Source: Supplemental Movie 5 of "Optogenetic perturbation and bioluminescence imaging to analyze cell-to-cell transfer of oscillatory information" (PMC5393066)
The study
The authors use blue light to switch genes on in cultured mouse C2C12 myoblast lines and film a luciferase reporter in single cells, to study signalling between cells through the Notch pathway. Hes1, a Notch target that represses itself, is known to rise and fall every 2-3 h in many cell types.

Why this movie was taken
It is a sender-receiver test. Light-sensitive sender cells make the Notch ligand Dll1 under blue light (hGAVPO system). They are co-cultured with light-insensitive receiver cells carrying destabilised luciferase driven by the Hes1 promoter. Blue light is pulsed with a 2.75 h period (2 min per pulse); a companion movie uses sustained light. Left: receiver luminescence (brighter means more reporter signal). Right: the same field with tracked cells coloured by the computed phase of their signal; which colour is which phase is not stated. A blue rectangle at upper right marks illumination. The clock shows hours from the start of illumination, -2.0 to 31.2 h, about 5 min per frame. No scale is given.

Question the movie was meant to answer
How does Hes1 reporter signal in individual receiver cells behave over time, before and during pulsed illumination of the co-culture, and how do the cells' phases compare with one another and with the light pulses?

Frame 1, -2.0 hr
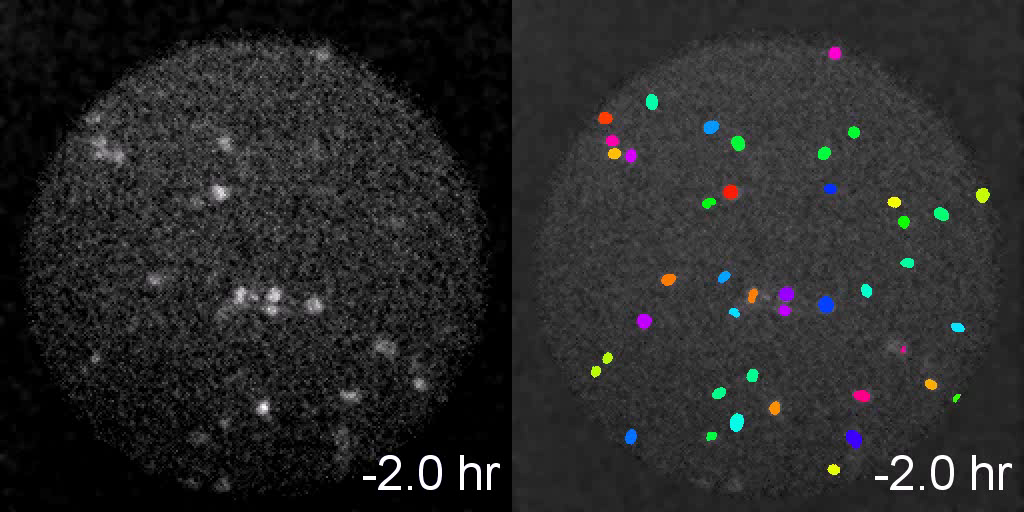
Receiver myoblasts are running their Hes1 promoters out of step with one another before any light-driven Notch signal arrives. The clock is two hours before illumination and no light marker shows. A minority of receivers glow clearly while many other tracked cells barely exceed background, and their computed phases span nearly the whole cycle. Most of the brightest receivers fall in one range of phases and many faint ones in another, so phase seems to follow reporter level. Some close neighbours share similar phases, but one frame cannot separate coupling from common ancestry or chance.

The sender cells among them are unseen, because only receivers carry luciferase. Under blue light, hGAVPO should switch on Dll1 in senders. From other work, Dll1 binding to Notch on a touching cell releases the Notch intracellular domain, which activates Hes1 with RBPJ. Hes1 protein then represses its own gene, and because its mRNA and protein are short-lived, repression lifts and expression returns every 2-3 h. Destabilised luciferase decays fast enough to report those falls as well as rises.

Pulsing the senders every 2.75 h, near that natural period, tests whether rhythmic Dll1 can pull these scattered receiver oscillators into a common phase.

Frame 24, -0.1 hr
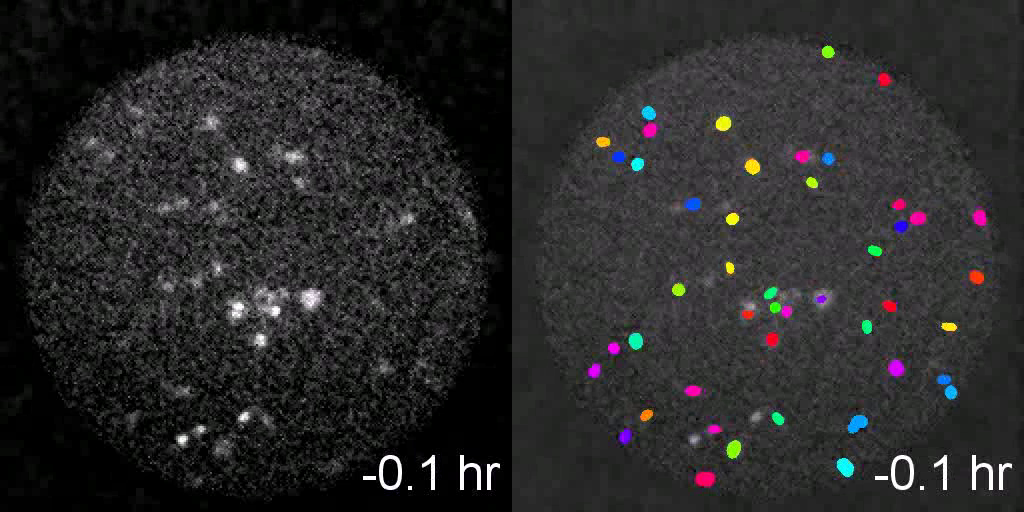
Receiver myoblasts are cycling on their own, with no light marker yet and therefore no light-driven Dll1. The receivers near the upper-left rim and those toward the lower-right rim start bright and fade within about an hour, while two in the upper middle brighten strongly, one from near background and the other from a moderate glow. This alternation fits Hes1 self-repression, with reporter decay exposing each fall.

Many cells' phases advance in the same order but at different rates. The large receiver at the end of the central cluster runs through roughly a full cycle in under two hours, whereas others lag or look irregular, probably through noisy expression and weak signal. Phases therefore remain scattered just before the first pulse. The upper-left neighbours pass through similar phases together and then spread apart, which argues against strong lasting coupling, though they also migrate.

The earlier link between phase and brightness holds better within a cell over time than between cells: the large central receiver stays bright even in phases where others are faint, probably because its baseline expression is higher.

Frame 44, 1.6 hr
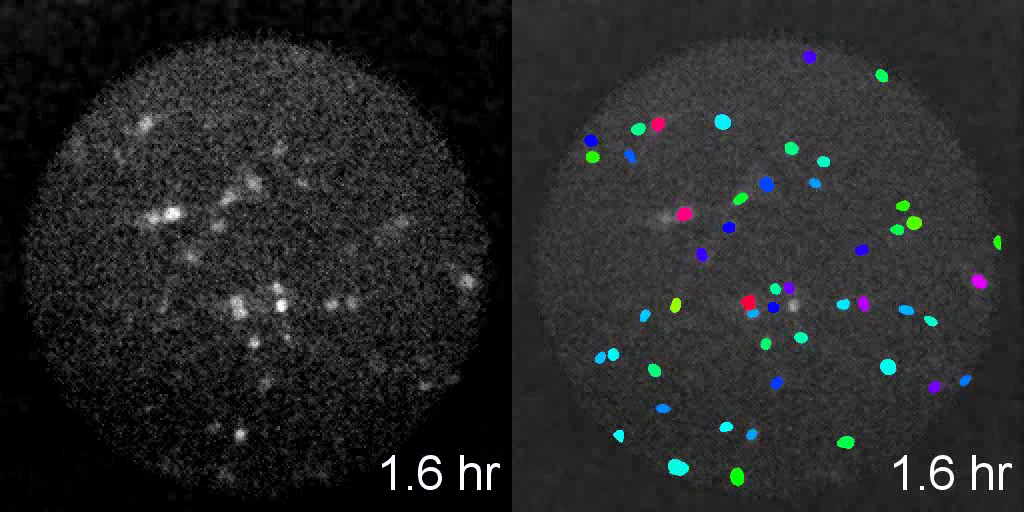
Receiver phases have begun to gather: within about 1.6 h of the light starting, most cells have moved from nearly the whole cycle into one sector, leaving a few outliers. Most gathered cells are faint, while the upper-left receiver further along the cycle has brightened and its reporter is high. The group therefore probably sits in a trough or early rise, with Hes1 expression low.

The first pulse, marked at clock 0, could do this if Dll1 on senders released Notch intracellular domain in receivers and reset their Hes1 loops. Making ligand and reporter takes time, however, so the narrowing visible by about 0.7-1.0 h seems early. In the companion movie with sustained light, receiver phases are already well aligned at light onset, before Dll1 could act. The computed phase may therefore anticipate a coming rise, or handling may align cells; chance or a direct light effect also remains possible.

The large central receiver probably divides: it splits into two bright bodies by 0.5 h, which separate; the tracked one dims. Its earlier brightness may partly reflect mitotic rounding, not simply higher baseline expression.

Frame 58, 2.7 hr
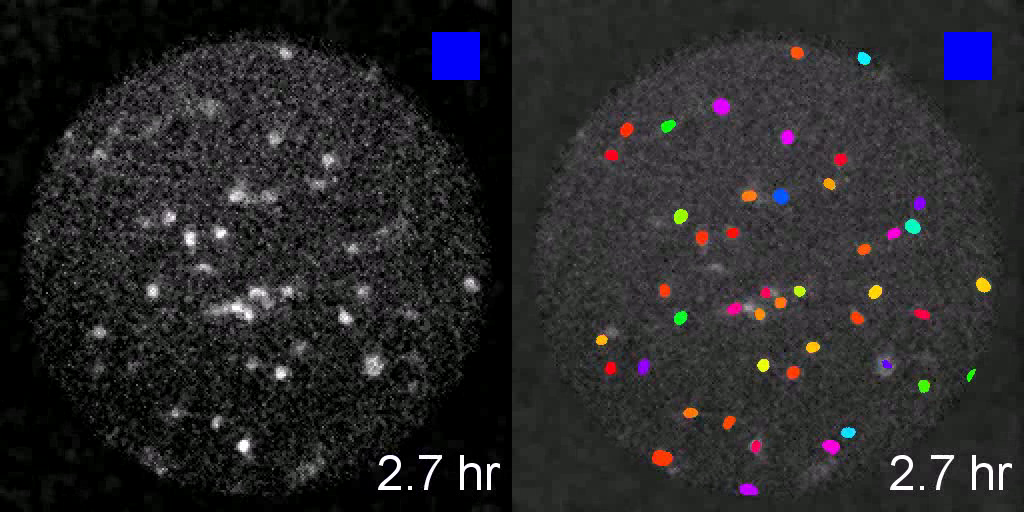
Most receivers have now raised Hes1 reporter together, the first shared rise since illumination began. Faint cells across the field brighten from about 1.7 h, and many are near their brightest by 2.3-2.6 h as their phases advance through the same sequence. This supports the earlier reading that the gathered group was in a trough or early rise.

The rise precedes the second pulse, marked only at 2.7 h, so that pulse cannot have caused it. A lag of roughly two hours after the first pulse is plausible for senders to make Dll1 and for Notch to activate Hes1 in receivers, though one shared peak does not exclude chance or a direct light effect.

Alignment is loose. The bright upper-left receiver, ahead at 1.6 h, has dimmed, probably through Hes1 self-repression and luciferase decay, while a lower-right receiver is still brightening. The new pulse reaches senders near the receivers' peak; if the lag holds, its Dll1 would support the next rise.

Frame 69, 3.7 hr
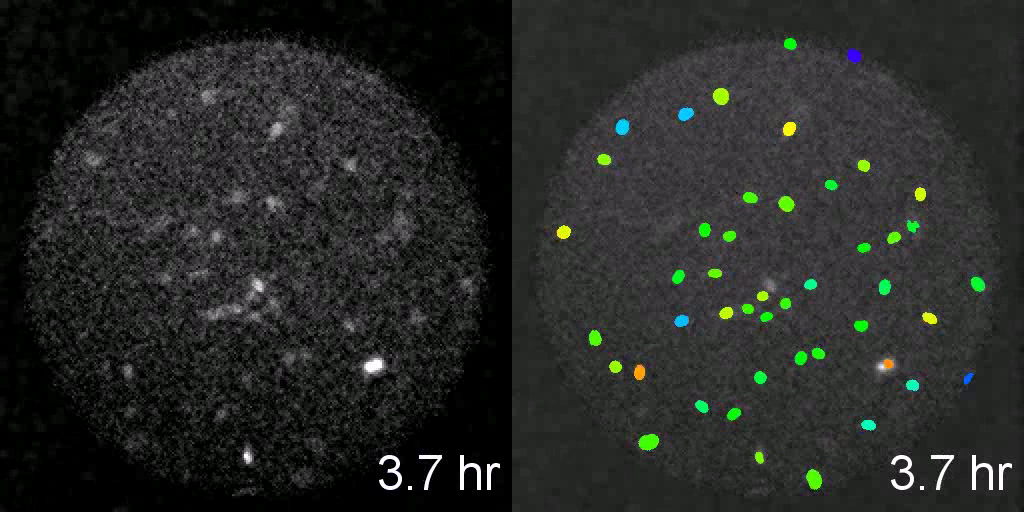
Most receivers are now coming down together from their first shared peak, as expected if accumulated Hes1 protein shuts its own promoter and the destabilised luciferase decays. Mean reporter falls from about 2.9 h and has roughly halved by 3.7 h, when most phases fall in one sector. Alignment is tighter than at the peak: receivers that lagged at 2.7 h sped through the following phases, while those ahead moved little. Part of this gathering may simply reflect slow phase progression during the decline, so it need not all be entrainment.

The second pulse at 2.7 h just precedes the fall, so newly induced Dll1 has probably not yet reached receivers as Notch signal; a direct light effect cannot be excluded.

One lower-right receiver does the opposite, brightening sharply by 3.1 h, then elongating into a two-lobed body. It is probably rounding and dividing, so its brightness and late phase may not report Hes1 activity alone.

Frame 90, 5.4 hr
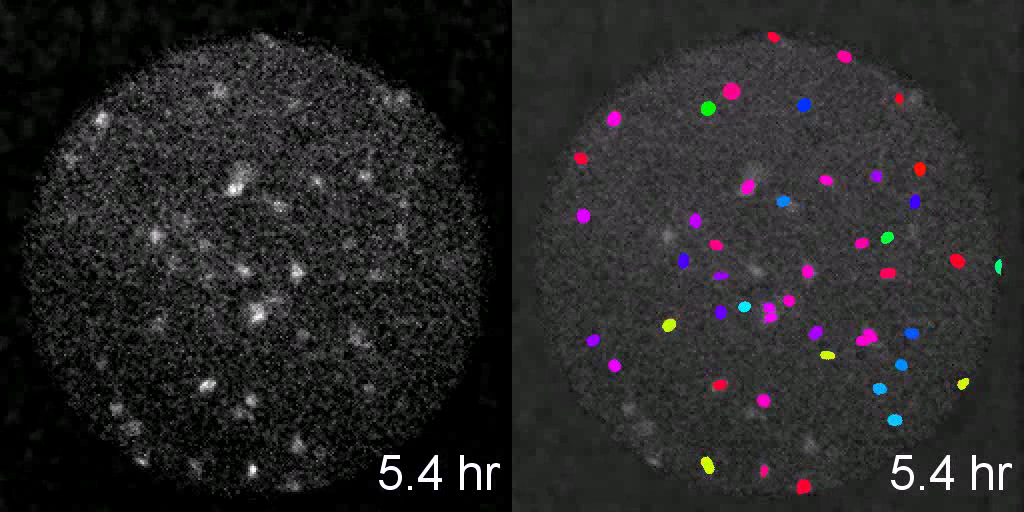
Receiver myoblasts have passed through a shared trough and are raising Hes1 reporter together a second time. Most are faintest around 4.2-4.5 h. Cells across the field brighten from about 4.8 h and many are bright by 5.4 h, roughly 2.75-3 h after the first peak. No new light marker shows, so the third pulse cannot have caused this rise. It follows the second pulse by about two hours, the lag seen after the first, which fits Dll1 from senders reinforcing each recovery from Hes1 self-repression. A free-running rhythm of similar period, aligned once, would look the same.

The tight group loosens as it rises: most cells reach late phases, but several lower-right receivers lag. This supports the caution that slow progression during decline exaggerated the gathering.

The two-lobed receiver separates into two bodies and fades, supporting division. Another toward the right rim brightens at 4.2 h, appears double by 4.5 h and dims, probably also dividing; its phase then trails the group.

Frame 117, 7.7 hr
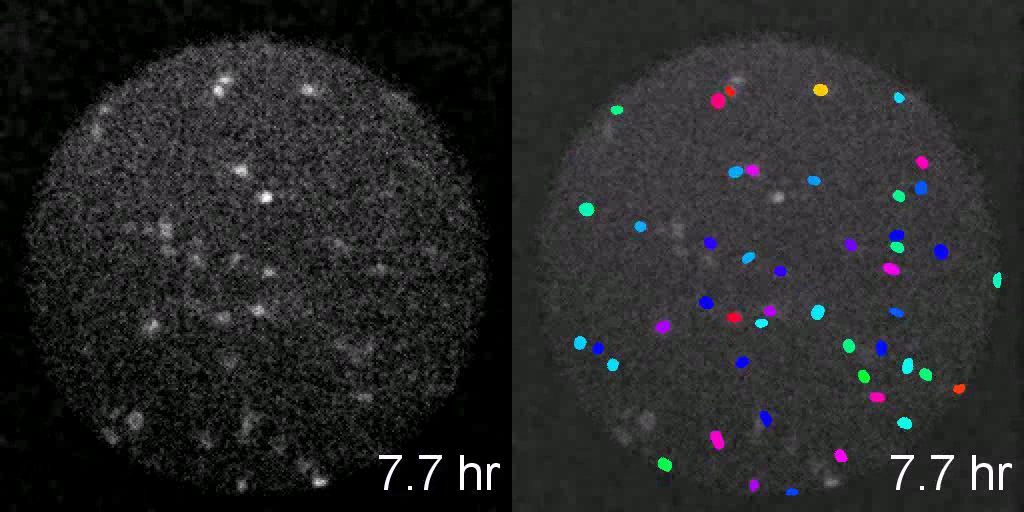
Receiver myoblasts complete a second shared fall in Hes1 reporter and start, less uniformly, on a third rise. Many stay bright to about 5.8-6.2 h, dim together, and are faintest around 6.9-7.3 h, roughly 2.8 h after the previous trough. This repeat fits Hes1 self-repression with luciferase decay, and a group rhythm close to the pulse period. The third pulse arrives at 5.5 h, just before the peak; if the two-hour lag holds, its Dll1 would now be supporting the recovery.

Phases gather during the decline and spread again by 7.7 h, while several lower-right receivers remain near the trough. Those laggards also trailed at 5.4 h, so one more cycle has not fully aligned them, suggesting loose entrainment or cell-to-cell differences in Notch input.

The upper-left receiver brightens at 6.2 h, appears as two bodies by 6.5 h and then fades, probably a division; its phase falls behind the group. A receiver near the upper rim does the same, brightening from 7.3 h and splitting into two compact bodies by 7.7 h, so its early brightness is probably mitotic and not an early Hes1 peak.

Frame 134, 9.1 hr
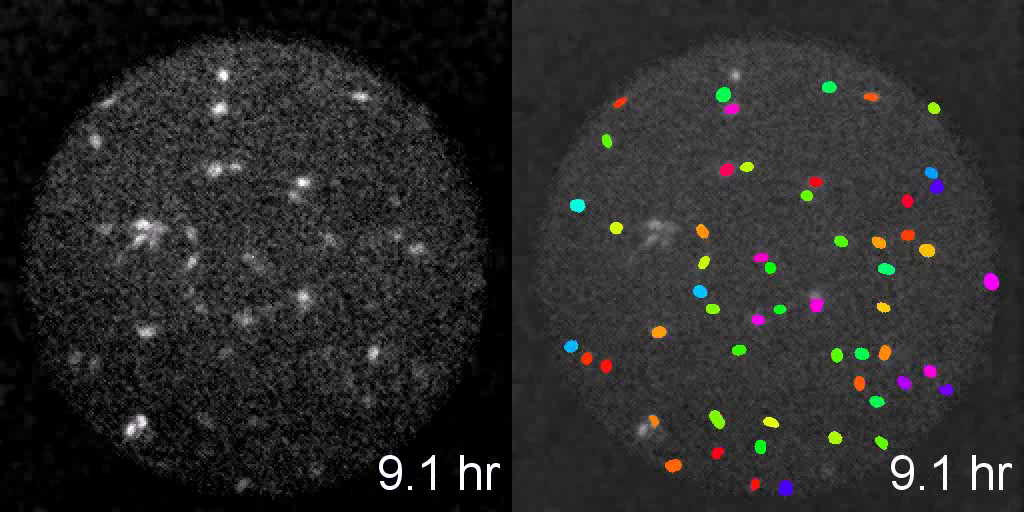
Receiver myoblasts complete a third shared rise and most now turn down, but the group is looser than in the previous cycle. Many central and right-hand receivers brighten to a maximum around 8.4-8.9 h, about 3 h after the last shared peak, and are starting to dim by 9.1 h as their phases move on into the falling sector. The rhythm therefore still roughly matches the pulse period. The fourth pulse comes at 8.25 h, too late for its Dll1 to drive this rise if the two-hour lag holds.

A few lower-right receivers are still in rising phases, but most others there have turned down with the rest, so the earlier regional lag has largely closed. One receiver right of centre brightens while its neighbours fade. The two bodies left by the upper-rim split fade by 8.2 h and both brighten again by 9.1 h. If they are sisters, their shared timing may be inherited, and the short interval from the earlier flare probably reflects division, not a fast Hes1 cycle.

At the lower left, a receiver brightens and compacts by 8.8 h, then appears as two bodies, probably another division rather than a Notch-driven rise alone.

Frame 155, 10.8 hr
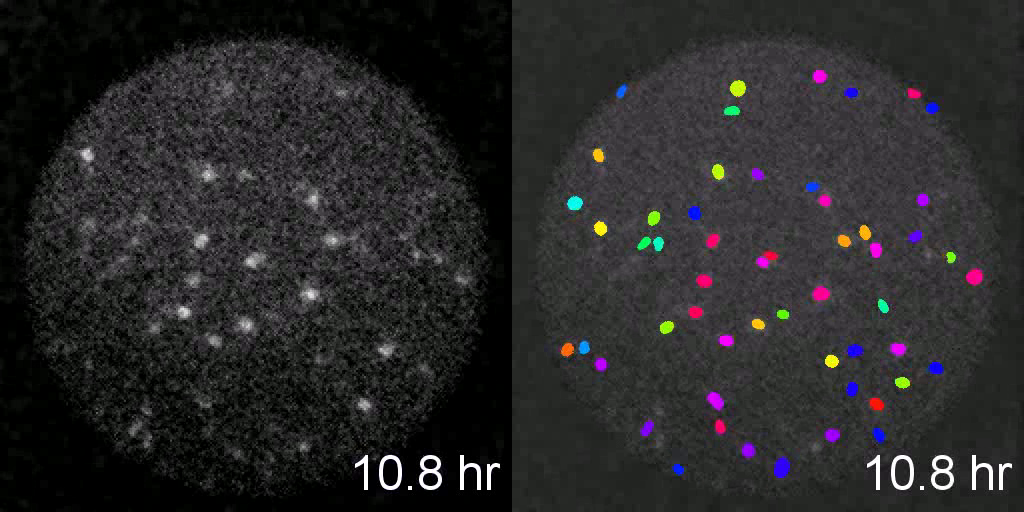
Most receiver myoblasts complete a third shared fall in Hes1 reporter and begin a fourth rise together. Reporter is lowest around 10.0 h, roughly 3 h after the last trough, and central receivers brighten from about 10.2-10.5 h as their phases advance through the usual order. Luciferase decay with Hes1 self-repression explains the fall. The recovery begins about two hours after the fourth pulse was due, consistent with newly made Dll1 lifting Notch signalling, but a free-running 2.5-3 h rhythm would also fit.

Alignment again tightens near the trough and loosens on the rise. The left-rim receiver is already past most of the group, while several lower-right receivers remain early in their rise. The upper-rim pair stays bright to about 9.7 h, then fades, and is still falling or low as others climb. One central receiver covers a full computed cycle in about 1.7 h, though its phase briefly reverses, so noise may contribute. The group rhythm thus persists without capturing every cell, probably because Notch input or intrinsic period differs.

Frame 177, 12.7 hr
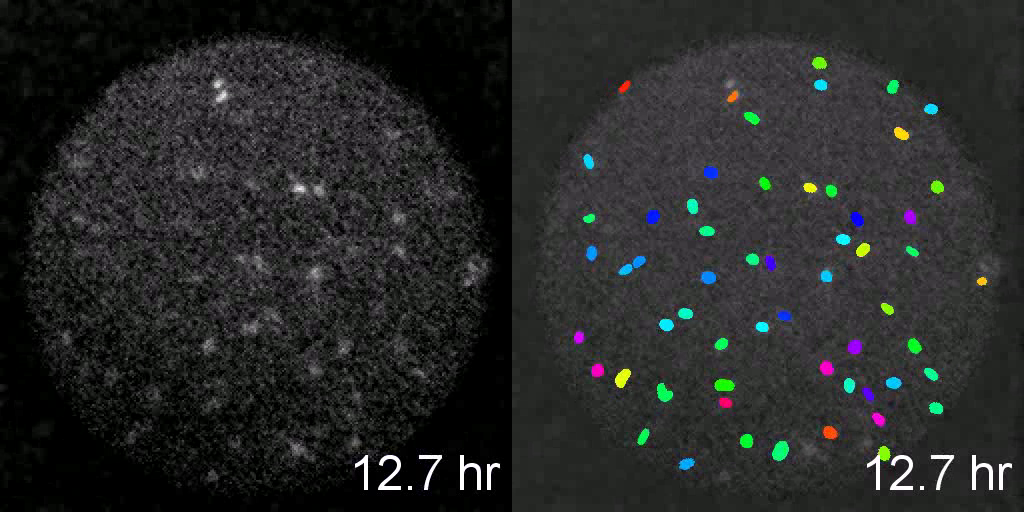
Receiver myoblasts complete a fourth shared rise and fall back toward a trough, so the group rhythm survives more than four pulse periods. Central receivers are brightest around 10.8-11.2 h, about 2.5-3 h after the last peak, then dim through 11.7-12.3 h, and most are faint by 12.7 h, fitting Hes1 self-repression and luciferase decay. The fifth pulse, at 11.0 h, falls near the peak as earlier ones did; at the two-hour lag its Dll1 would help the next recovery.

Phases gather by 12.1-12.5 h, but receivers along the lower edge trail the central ones, and some lower-right ones sit well outside the group.

The right-of-centre receiver looks double by 11.4 h without first rounding up brightly; one body then fades and the other flares at 12.1-12.3 h. This looks more like two touching cells parting, each on its own Hes1 timing, than a division. An upper-rim receiver brightens as the others fade and becomes two compact bodies by 12.7 h, probably dividing, so its signal need not reflect Notch input alone.

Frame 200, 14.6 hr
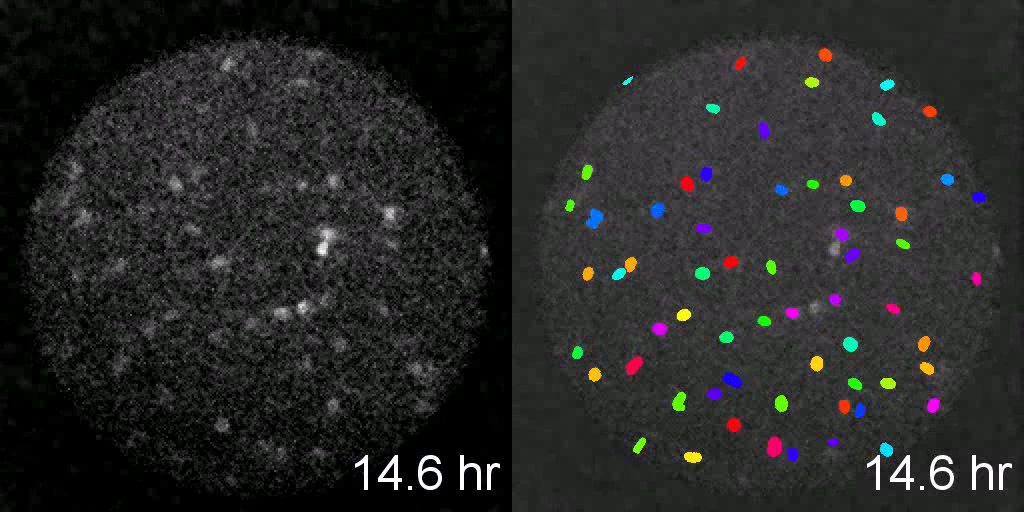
Receiver myoblasts make only a weak, dispersed fifth rise in Hes1 reporter and lose their common phase during it. Mean reporter climbs about a fifth from the 12.7-13.0 h trough to a low, broad peak around 13.8-14.1 h, about 3 h after the last. Phases, however, are already spread almost at random by 13.4-13.8 h. The rise begins about two hours after the 11.0 h pulse, still consistent with Dll1 raising Notch input as Hes1 self-repression lifts in some cells. The sixth pulse arrives at 13.75 h.

The fall is ragged too: at 14.6 h phases span nearly the whole cycle, and two adjacent central receivers brighten while others fade. Earlier declines gathered the cells; this one has not so far, weakening the idea that decline alone aligns them. Probably periods differ and Notch input is uneven, though noise in faint signals could exaggerate the spread.

The right-of-centre receiver that flared at 12.1-12.3 h dims, rounds up brightly by 13.2 h, splits into two bodies by 13.5 h and fades, probably a division that may also disturb its phase.

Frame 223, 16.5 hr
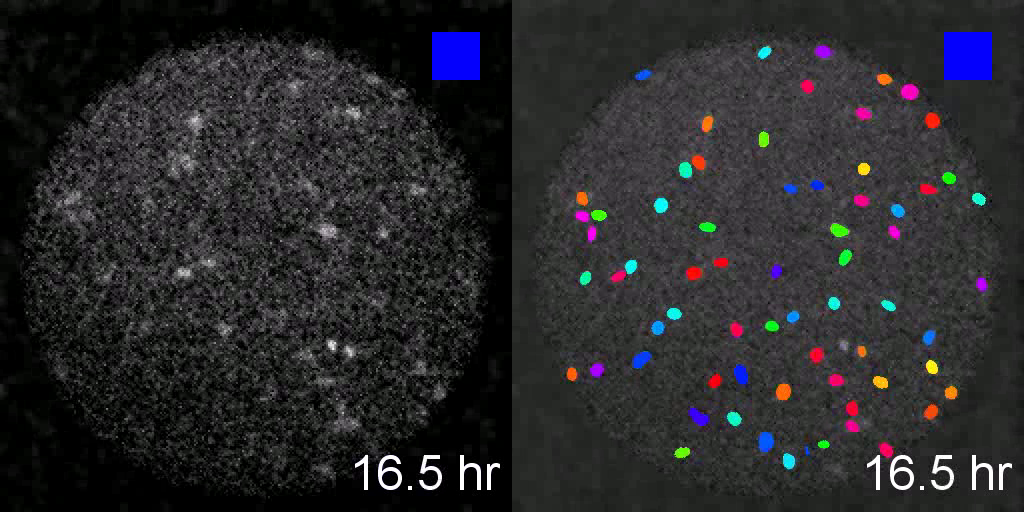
Receiver myoblasts recover a partial common rhythm in the trough, then scatter again during a sixth, ragged rise in Hes1 reporter. Phases gather loosely from about 14.9 to 15.7 h as reporter reaches its low. Upper-left receivers then brighten by 15.8-16.2 h, about two hours after the 13.75 h pulse, still consistent with Dll1 adding to release from Hes1 self-repression.

By 16.5 h somewhat more than a third of receivers are at or near peak phases, and the rest are spread through the cycle, so alignment is no better than chance. Two adjacent central receivers and another pair below them pass their peak phases around 14.9-15.3 h, roughly half a cycle out of step. The lower pair fades as others climb; the upper pair's signal stays strong to about 16.2 h before dimming. Notch input probably biases the receivers' intrinsic clocks without capturing them all. The seventh pulse, marked now, falls close to the peak of mean reporter, though most individual cells are not at their own peak.

A lower-right receiver brightens until 16.2 h and becomes two compact bodies by 16.5 h, probably dividing.

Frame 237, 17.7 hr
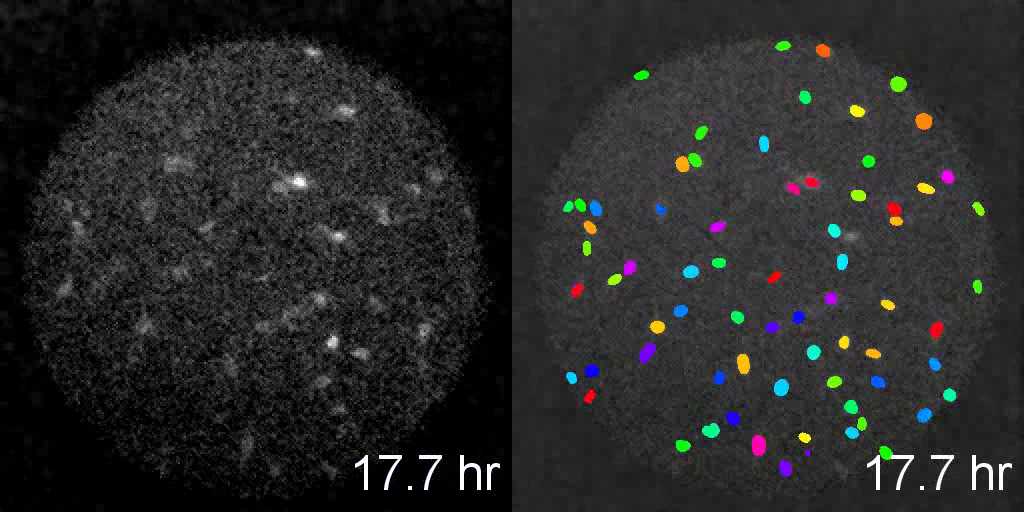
Receiver myoblasts come down from a weak sixth shared peak, with half in declining phases and over a third already rising late or peaking, so the common rhythm persists only as a loose tendency. Phases draw together around 17.0 h, just past the peak, and stay loosely grouped in the decline to 17.5 h; mean reporter drops only slightly. Upper-left and central receivers fade between about 16.7 and 17.5 h, as Hes1 self-repression and luciferase decay predict.

Two adjacent upper-middle receivers do the opposite: one flares from near background by 16.9-17.2 h and stays bright. Central receivers also brighten by 17.7 h. If the two-hour lag holds, Dll1 from the 16.5 h pulse is too late to drive these rises, so intrinsic Hes1 cycling or Notch input from other sender contacts probably does.

The lower-right pair moves apart, supporting division. One presumed daughter stays much brighter through the majority's fall, so sisters may inherit reporter or Notch signal unequally.

